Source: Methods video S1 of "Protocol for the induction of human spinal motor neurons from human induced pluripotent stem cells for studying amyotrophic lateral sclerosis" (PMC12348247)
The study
The authors describe how to turn human iPSCs into spinal lower motor neurons, using three small molecules and then Sendai virus carrying Lhx3, Ngn2 and Isl1, and how to follow the cells by live imaging.

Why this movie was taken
It is an example recording for the single-cell survival analysis. It is a single greyscale panel, phase contrast, with no fluorescent marker shown; a GFP recording for the same analysis is a separate video. For this assay, cells are seeded in 12-well plates with a 10:1 mixture of virus without and with EGFP, and imaged in a BioStation CT with a 10x objective as 5 × 5 tiles (seams between tiles are visible), every 6 h, within about days 11–21 of the protocol. Many video frames are repeats (about 33 distinct). No clock or scale bar is visible. Whether the line is 201B7 (healthy control) or A3411 (TDP-43 M337V, ALS model), and any treatment, is not stated.

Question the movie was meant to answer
How do the cells in the culture look over days of imaging, and do individual cells stay in place, change or disappear?

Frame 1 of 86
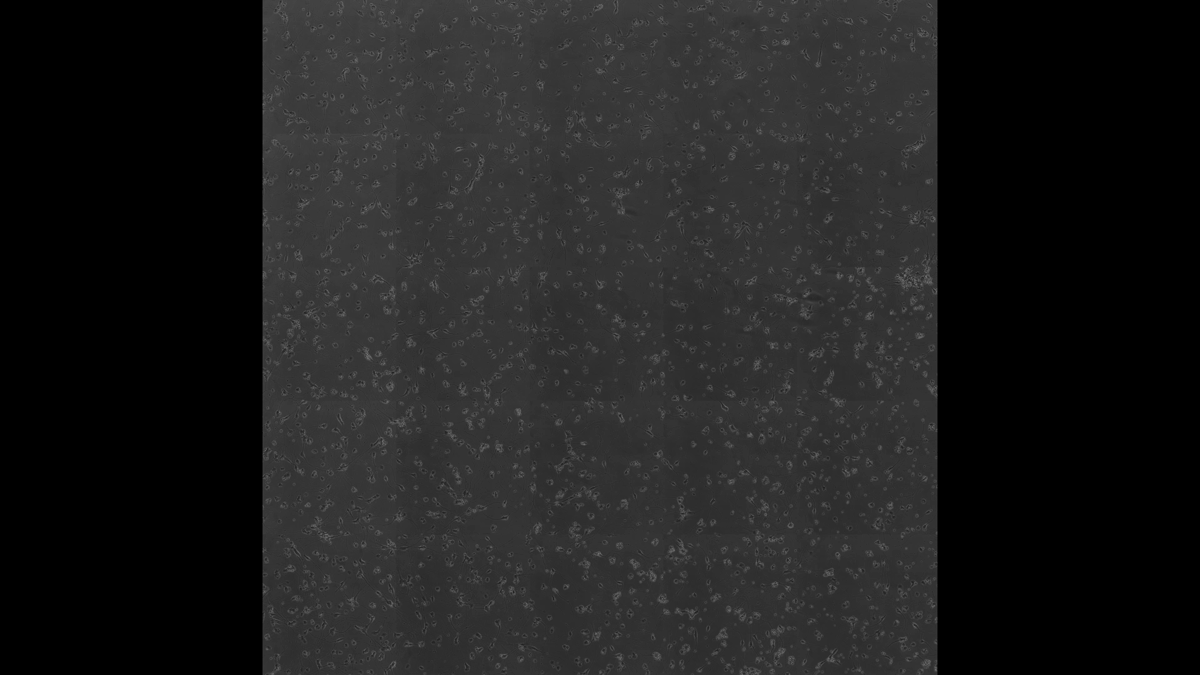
These are human neurons in the making: iPSCs carried toward a spinal motor neuron fate by small molecules and then by Sendai virus expressing Ngn2, Isl1 and Lhx3. In other work, Ngn2 drives neurogenesis and cell-cycle exit, while Isl1 and Lhx3 form a complex that switches on motor neuron genes (PMC5394944). Conversion need not be complete: in an earlier one-vector version of the method only about 6% of all cells were neurons at day 14, most of them motor neurons (PMC5363292). Neurons that have left the cycle cannot replace lost neighbours, so following individual neurons can measure survival. That matters for ALS, where motor neurons degenerate, although this movie does not say whether the cells carry the TDP-43 mutation.

At the start the culture is sparse and already neuron-like. Most cells sit singly, in pairs or in small clusters, with one denser clump near an edge of the field. Many have compact somata and others are spindle-shaped with tapering processes, while faint, hair-thin fibres cross the bare substrate. These are probably neurites, since the companion EGFP recording of the same field shows labelled somata with long processes at this moment. Some small round bodies lack visible processes; they could be poorly attached, dying or simply unresolved at this scale. Phase contrast shows shape and thickness, not fate, and a dead body can stay attached, so persistence here is only weak evidence of survival.

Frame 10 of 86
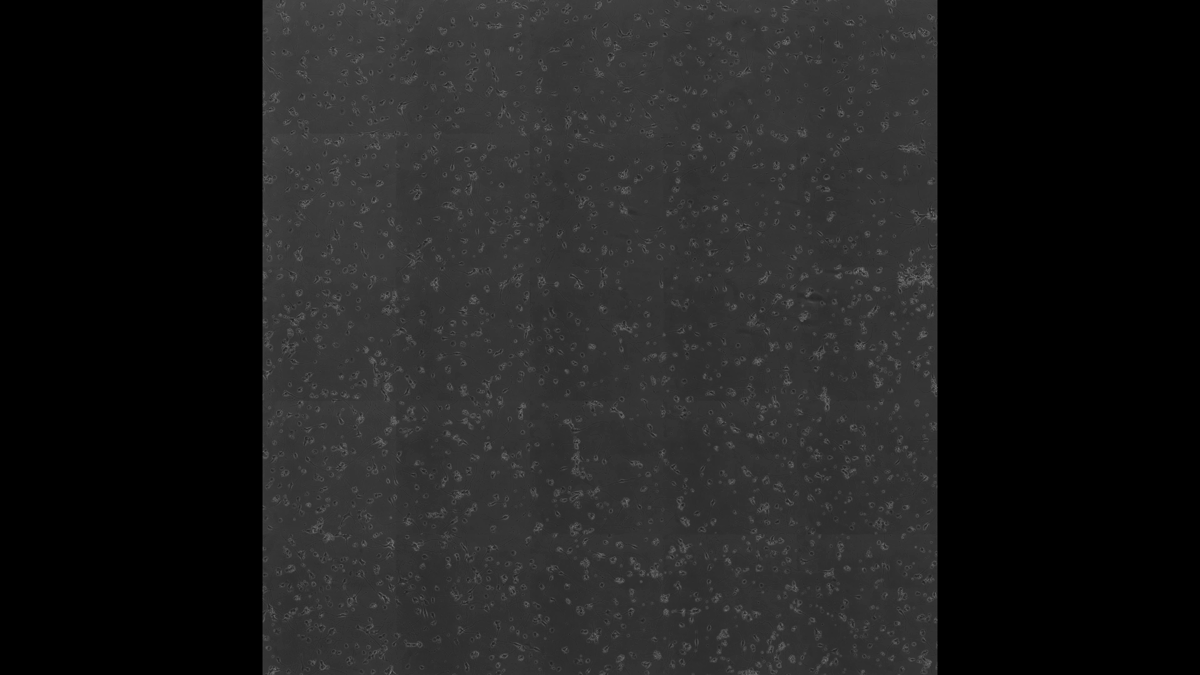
The young neurons are still moving and re-sorting, so this early phase, two imaging steps or about 12 h, is mainly rearrangement with no obvious wave of death. Density looks similar across the field, and the companion EGFP recording of the same field shows no drop in brightly labelled somata. The dense clump at the edge holds its place, but many single cells and small groups have shifted between successive time points. In the close-up, one loose group draws into a narrow chain of cell bodies while the scattered group just below it thins out; some of those cells may have joined the chain, though steps of about 6 h are too coarse to prove it. Several long spindle-shaped cells seen at the start are no longer recognisable, and flat, phase-dark cells are fewer, so more somata now look compact and raised.

In other neuronal cultures, somata are pulled along neurites under actomyosin tension, and clusters form when the substrate holds neurons weakly (PMC10534818). Something similar is probable here. For the survival assay, a cell missing from its former position may have moved rather than died.

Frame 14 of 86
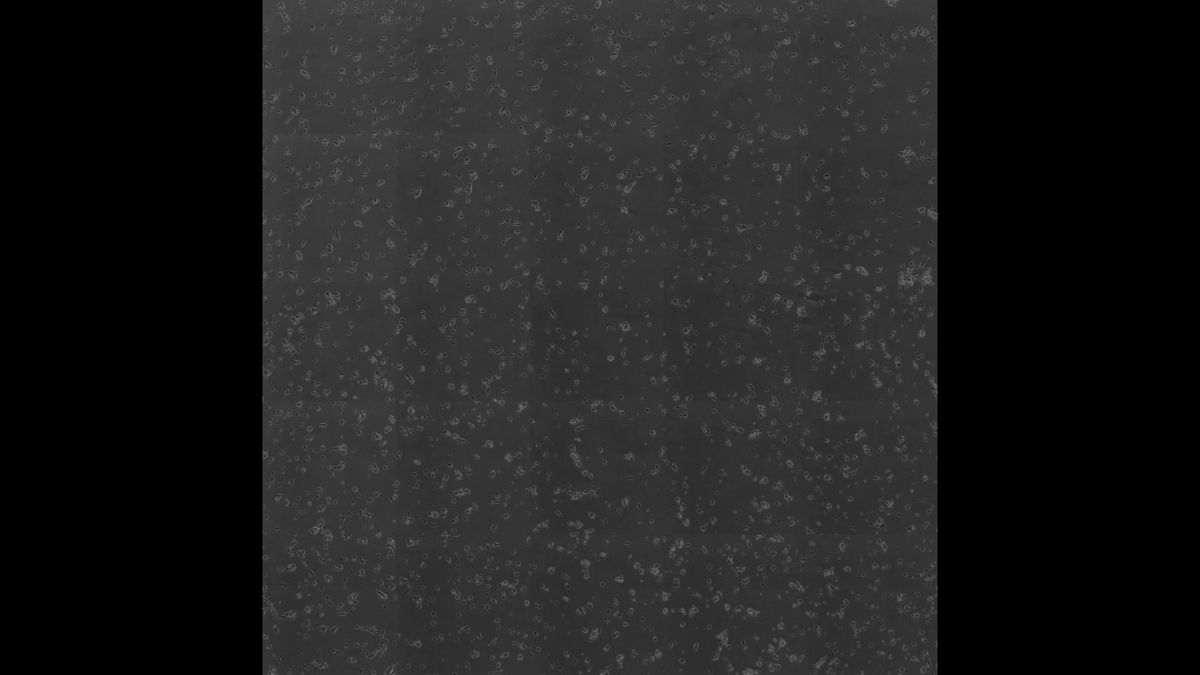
The neurons remain motile, and their small groups are remodelled within what is probably a single 6 h step, since the picture holds still and then changes all at once. In the close-up, a branched group draws into a compact clump and a tall, narrow group shortens into a rounded one. The chain of somata persists but bends and becomes less continuous, while cells just below it now lie in a row across its lower end. Elsewhere some groups become more elongated, so this is not simply one-way clumping.

Such changes probably reflect a shifting balance between cell-cell adhesion, tension along neurites and grip on the substrate; compaction would follow where cells hold each other more strongly than the surface. The dense edge clump stays put and overall density looks similar, so there is no sign of widespread loss. Individual deaths could still be hidden, because many single somata cannot be matched across this step and cells inside clumps overlap.

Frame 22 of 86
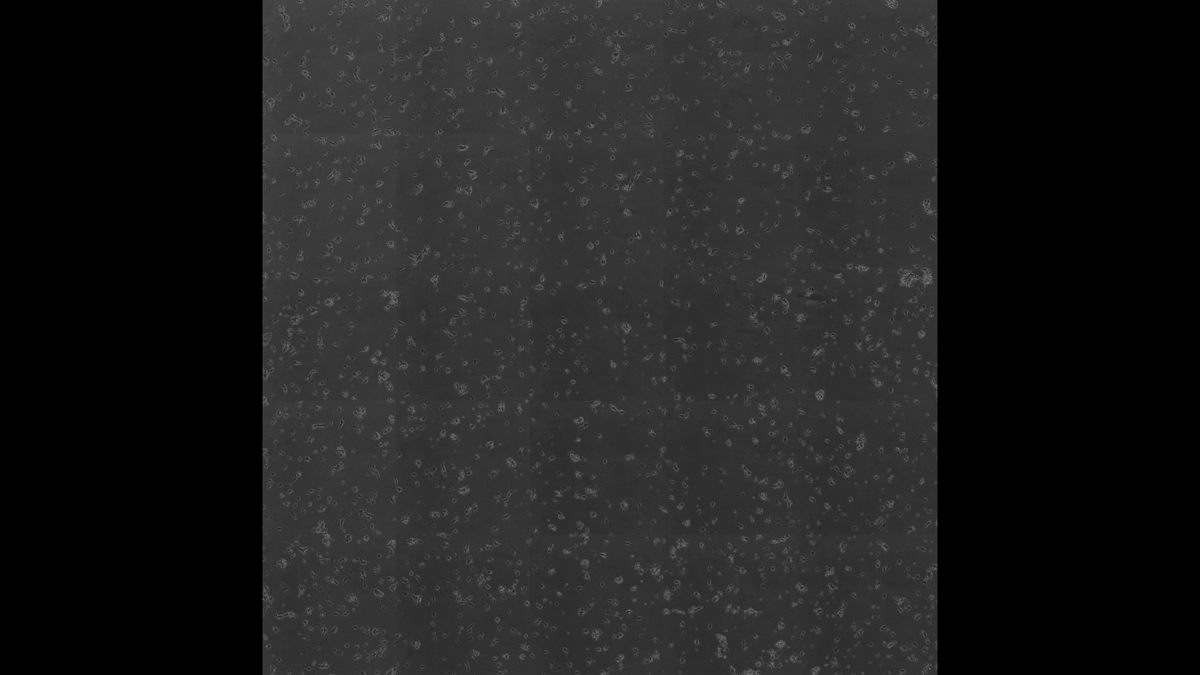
The neurons keep exchanging neighbours, and small aggregates prove less permanent than they looked. Over two changes of picture, probably about 12 h, the chain of somata first shortens and breaks, then is reduced to a few separate compact groups, and the row of cells across its lower end also breaks up. The chain was therefore a passing arrangement rather than the start of a stable structure. Meanwhile a group on the far side of the close-up rounds into a tight, rosette-like clump in the first step and keeps that form in the second. The dense edge clump also looks tighter, with a clearer gap between its two parts.

One guess is that neurites linking the somata pull them into local knots, and strings snap where contacts or substrate grip are weakest. Elsewhere, new elongated groups appear. Density remains broadly similar, so redistribution explains most of the change, though some chain cells could have died or detached unseen.

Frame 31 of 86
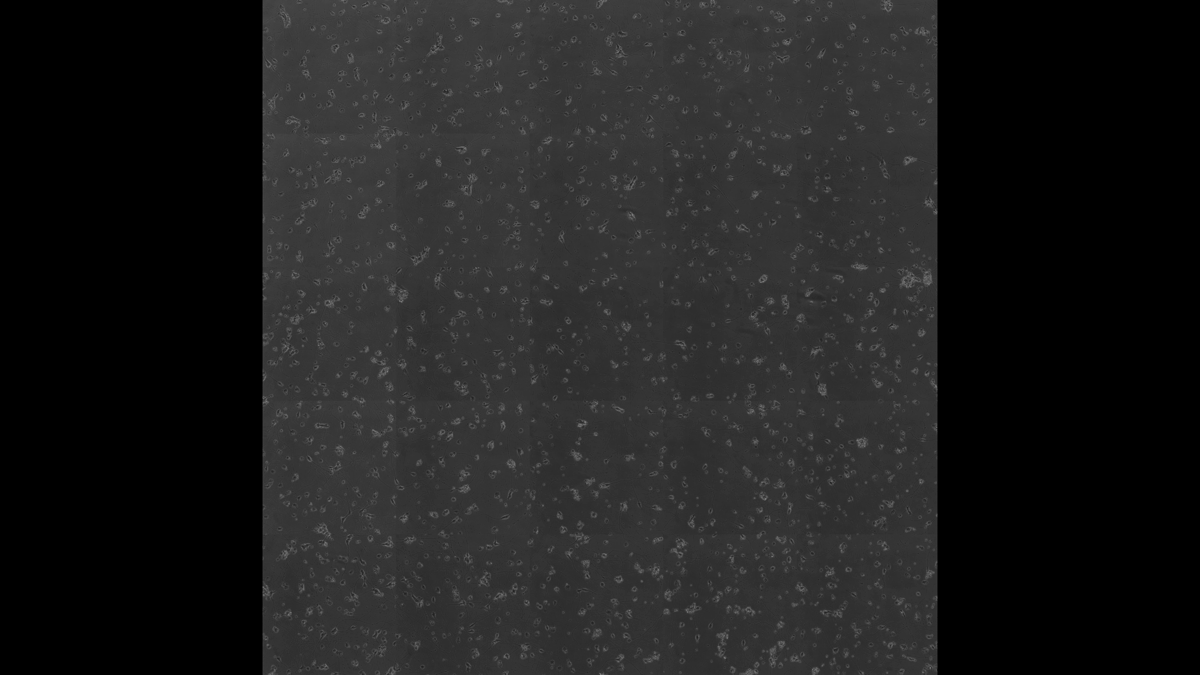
The neurons continue to trade compact and extended arrangements, but the larger groups now act more as lasting anchors than the broken chain did. Over two imaging steps, about 12 h, several clusters stay near their earlier positions while their outlines change. In the close-up, a branched group first draws into a rounder knot, then spreads out again slightly. Elsewhere, a tight, round clump becomes longer, while an elongated group not far from it compacts into a ball. A short curved string of somata near the upper edge also gives way to a clumped group.

Compaction is therefore reversible, which fits a continuing contest between cell-cell adhesion, probable neurite tension and substrate grip. The dense edge clump persists and overall density stays similar. Yet the companion EGFP recording of the same field loses about a tenth of its brightly labelled somata in this interval. Some labelled cells lose the signal within one step while their phase-contrast body stays in place, which elsewhere marks membrane rupture at death (PMC6494885). The culture is therefore probably losing neurons slowly, without a wave, and phase contrast hides much of it.

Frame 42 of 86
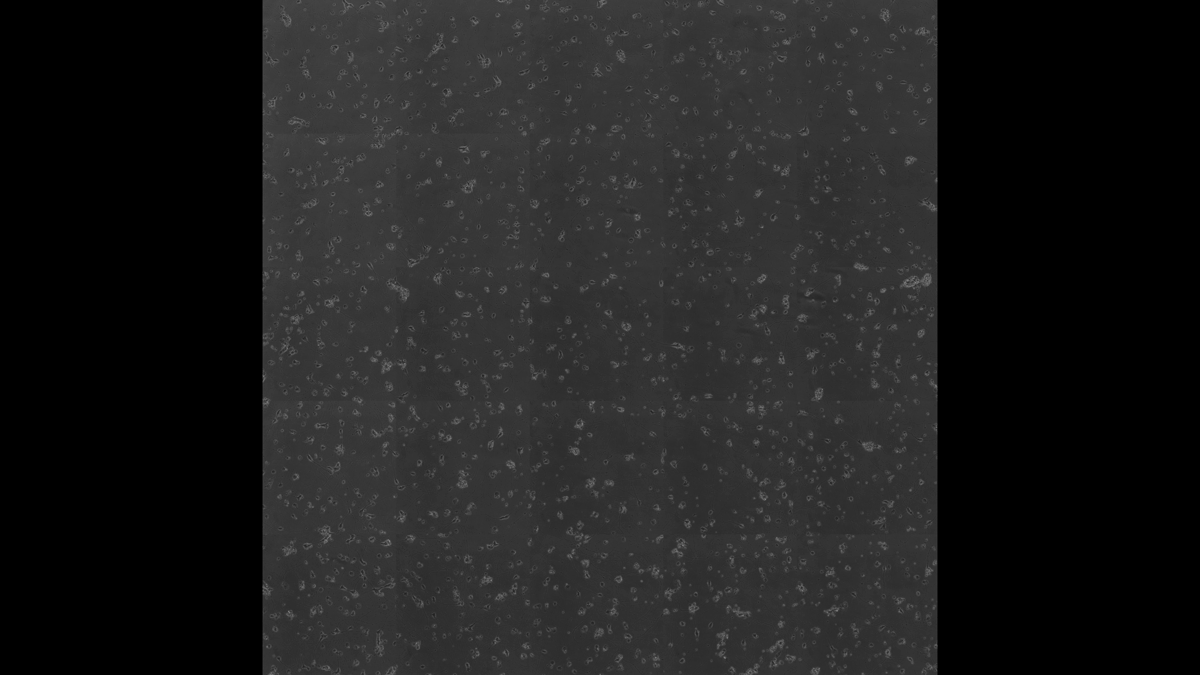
The neurons are settling: clusters now tighten and stretch where they sit instead of trading members widely. Over two imaging steps, about 12 h, most single somata and small groups can be matched from start to finish.

The larger aggregates change most, mainly in the second step. The inner part of the dense edge clump draws from a loose mass into a smoother, tapered body. The ball-shaped clump becomes a lens about twice as long as wide, with a single cell body at each tip, and its irregular neighbour narrows into an upright oval. Their long axes differ, which argues against one current of medium dragging them all.

Stronger cell-cell adhesion would smooth the outlines. Faint fibres, probably neurites, fan out from the lens-shaped clump, so tension along them could draw it out, although cells moving at its tips would give the same outline. Body density stays nearly level, but brightly labelled somata in the companion EGFP recording fall by about 14%. That is steady attrition rather than a wave, and most of it leaves little trace in phase contrast because dead bodies can stay attached.

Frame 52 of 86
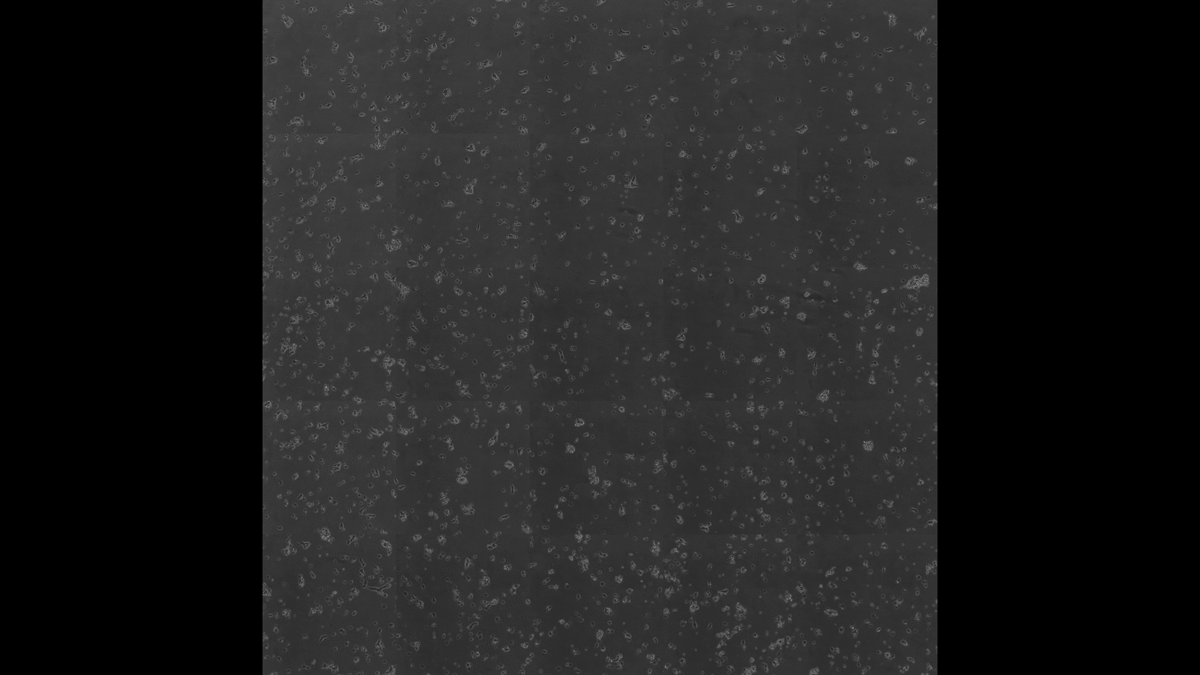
The neurons' settling was real but interrupted: for two imaging steps their clusters and about 90% of single bodies stay matchable, then cells across the whole field shift in the last change of picture, with only about 73% near their old place.

The larger changes come first. The two parts of the dense edge clump join into one tapered mass with a few cells trailing from it, and the lens-shaped cluster rounds up again as a spindle-shaped cell appears to pull away from one tip, so its stretched form was not permanent. In the last change, two neighbouring loose groups in the close-up give way to a tall stack, while two rounded clusters above them hold their places. Loosely held cells shift most and large aggregates least.

A field-wide, single-step shift suggests a disturbance, probably a change of medium, rather than a spontaneous burst of migration: background fluorescence in the companion EGFP recording drops at the same step, as fresh medium could cause, and an earlier protocol changed medium every 3 days (PMC5363292). A skipped time point could also contribute. Body density stays similar, but brightly labelled somata fall by about 16% over the interval, so neurons are probably still being lost. Many cells cannot be followed across the final step, where moved and dead are hardest to tell apart.

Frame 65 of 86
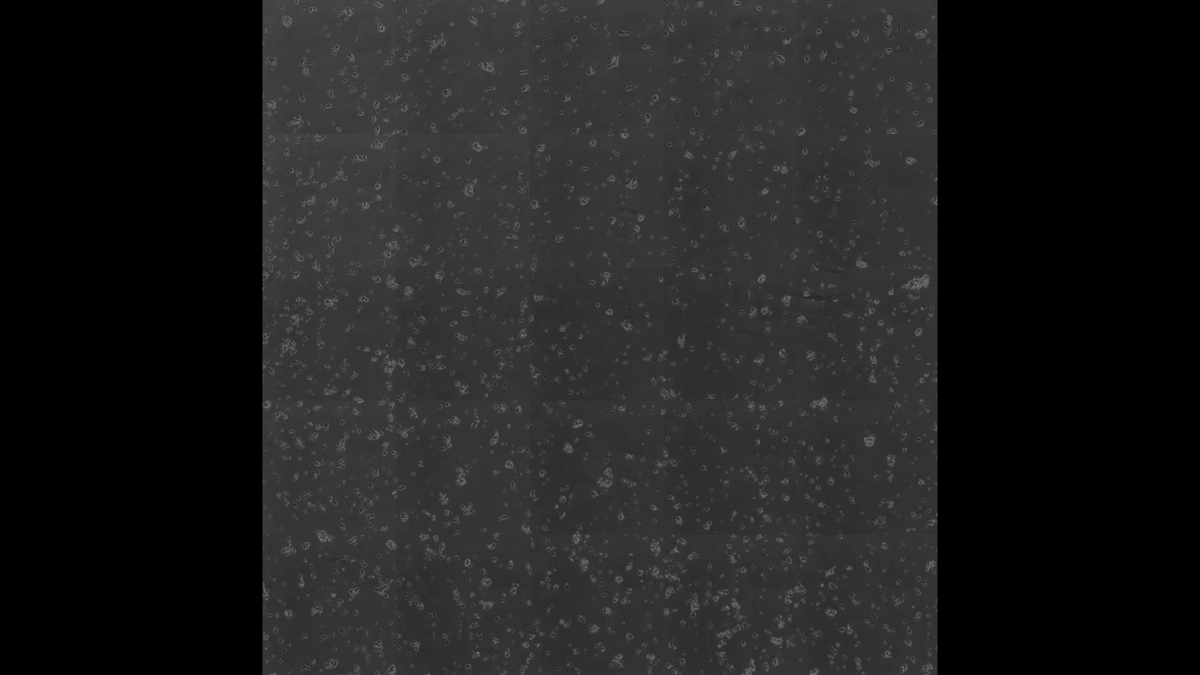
The neurons consolidate locally: loose neighbours draw into shared clusters while established ones stay anchored. Over three imaging steps, about 18 h, the tall stack and the cells beside it in the close-up gather into one broader, tighter clump that persists to the end of the interval. The two rounded clusters above it hold their places, and so does the compact ball nearer the edge, the former lens, which now stays round. Its neighbour, the former upright oval, is the restless one: it lengthens as smaller cells join one end, rounds up, then spreads crosswise, all within about a clump's width. The dense edge clump keeps its tapered wedge with almost no change in size.

The neighbour's changing axis therefore reflects cells joining and leaving at least as much as any pull from neurites, and it lies on a tile seam that could exaggerate the change. Stronger adhesion among the gathered cells could explain why the new clump lasts. Nearly nine in ten bodies stay within half a cell width at each step and body number is almost unchanged. Brightly labelled somata in the companion EGFP recording nevertheless fall by about 15%, so a level count of bodies is not a level count of living neurons. Merging into clumps could also be mistaken for disappearance.

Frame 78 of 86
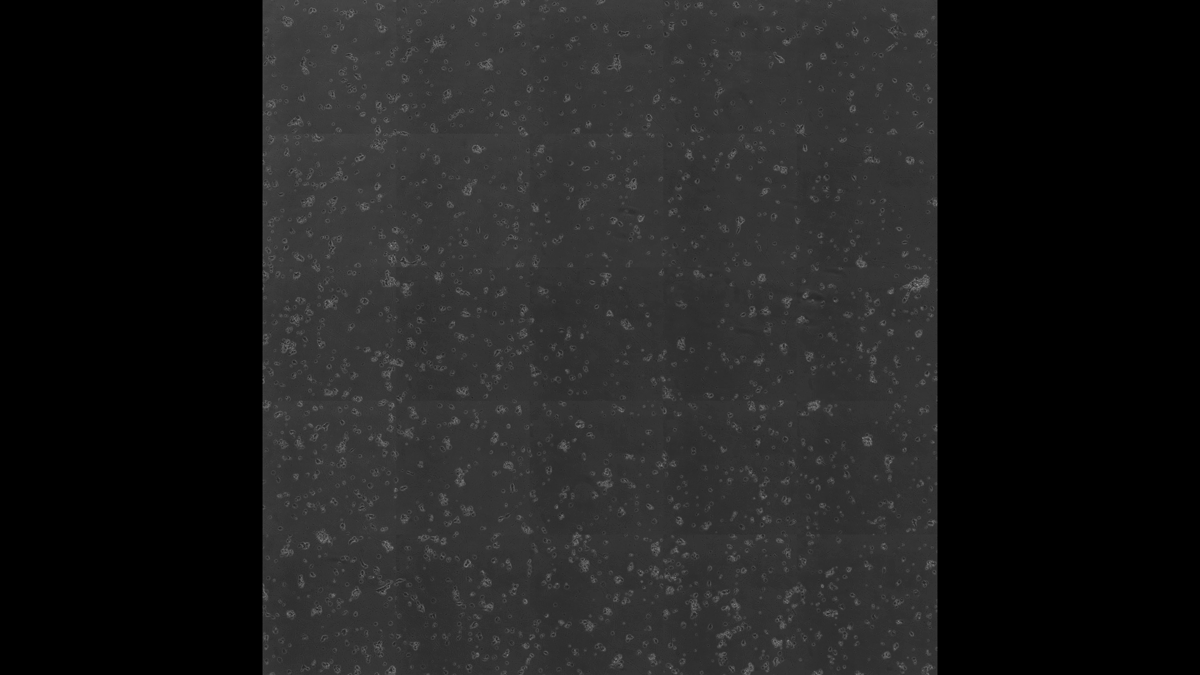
The neurons keep consolidating in small steps, and most local anchors hold. Over three imaging steps, about 18 h, loosely spaced cells in the middle of the close-up draw into one compact knot in the first step, which then persists, and two adjoining groups above the tile seam fuse into a single clump by the last. A nearby stacked pair of clusters and the compact ball nearer the edge of the field stay close to where they were. The angular cluster beside that ball changes outline again while moving little, and the dense edge clump keeps its wedge shape.

Quick gathering followed by quiet steps suggests that new contacts, once made, are stabilised, probably by cell adhesion molecules and intertwined neurites, though neither is visible. Positions are the steadiest so far, with about 90% of bodies within half a cell width at each step.

Stillness is not the same as survival. Body density hardly changes, yet brightly labelled somata in the companion EGFP recording fall by about 14%, and some labelled cells go dark within one step while their bodies stay put in phase contrast. Part of this apparent stability is probably bodies that are dead but still attached, so the image fits slow loss rather than a mostly surviving culture.

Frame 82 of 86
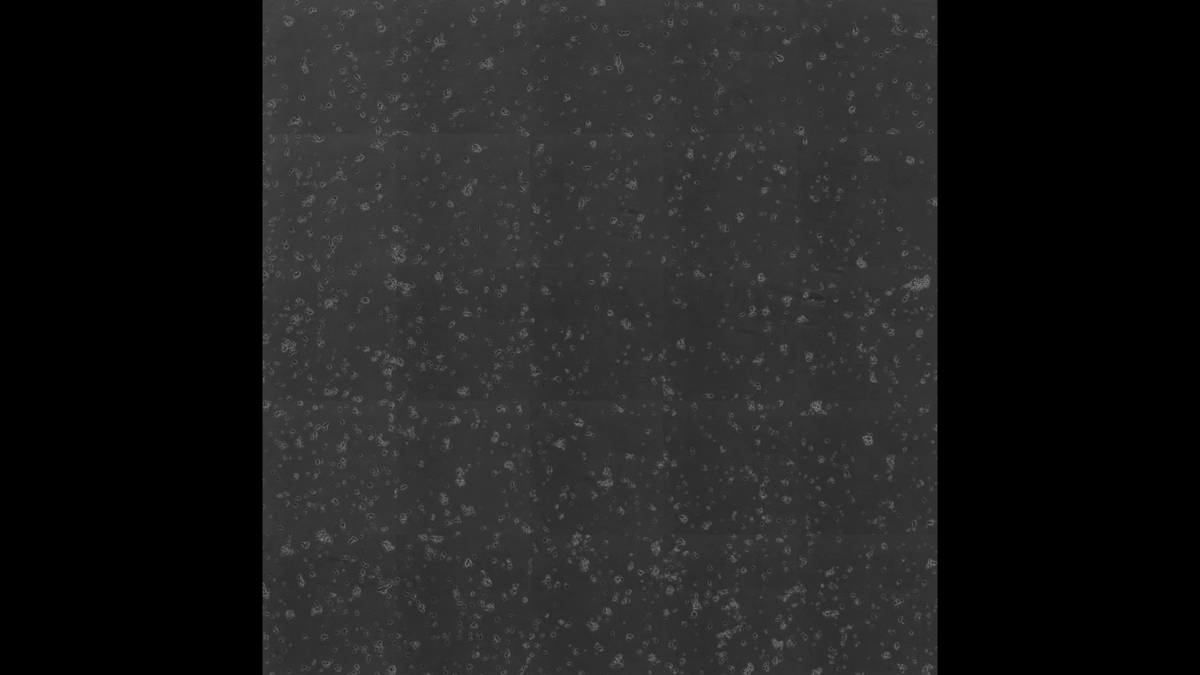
The neurons are mostly holding position, with one local burst of gathering. The picture holds still and then changes once, probably a single 6 h step. In the close-up, loose groups near its upper edge regroup into two broader, denser clumps. They lie beside a tile seam, so small stitching offsets could exaggerate the merging, but the change is larger than the shift of neighbouring cells. A star-shaped clump lower down becomes stretched to one side, and a small angular body rounds up in place.

Rounding without travel would fit a cell or pair losing tension from its neurites or substrate contacts. It could also be an early sign of distress, and phase contrast alone cannot decide.

The two-part stack, the compact ball and the wedge-shaped edge clump stay put, and about 90% of bodies remain within half a cell width. This fits adhesion-stabilised anchors, but attached dead bodies would also hold still. The companion EGFP recording loses only about 3% of its brightly labelled somata in this step, so there is still no wave of loss, although cells inside the new clumps can no longer be scored one by one.

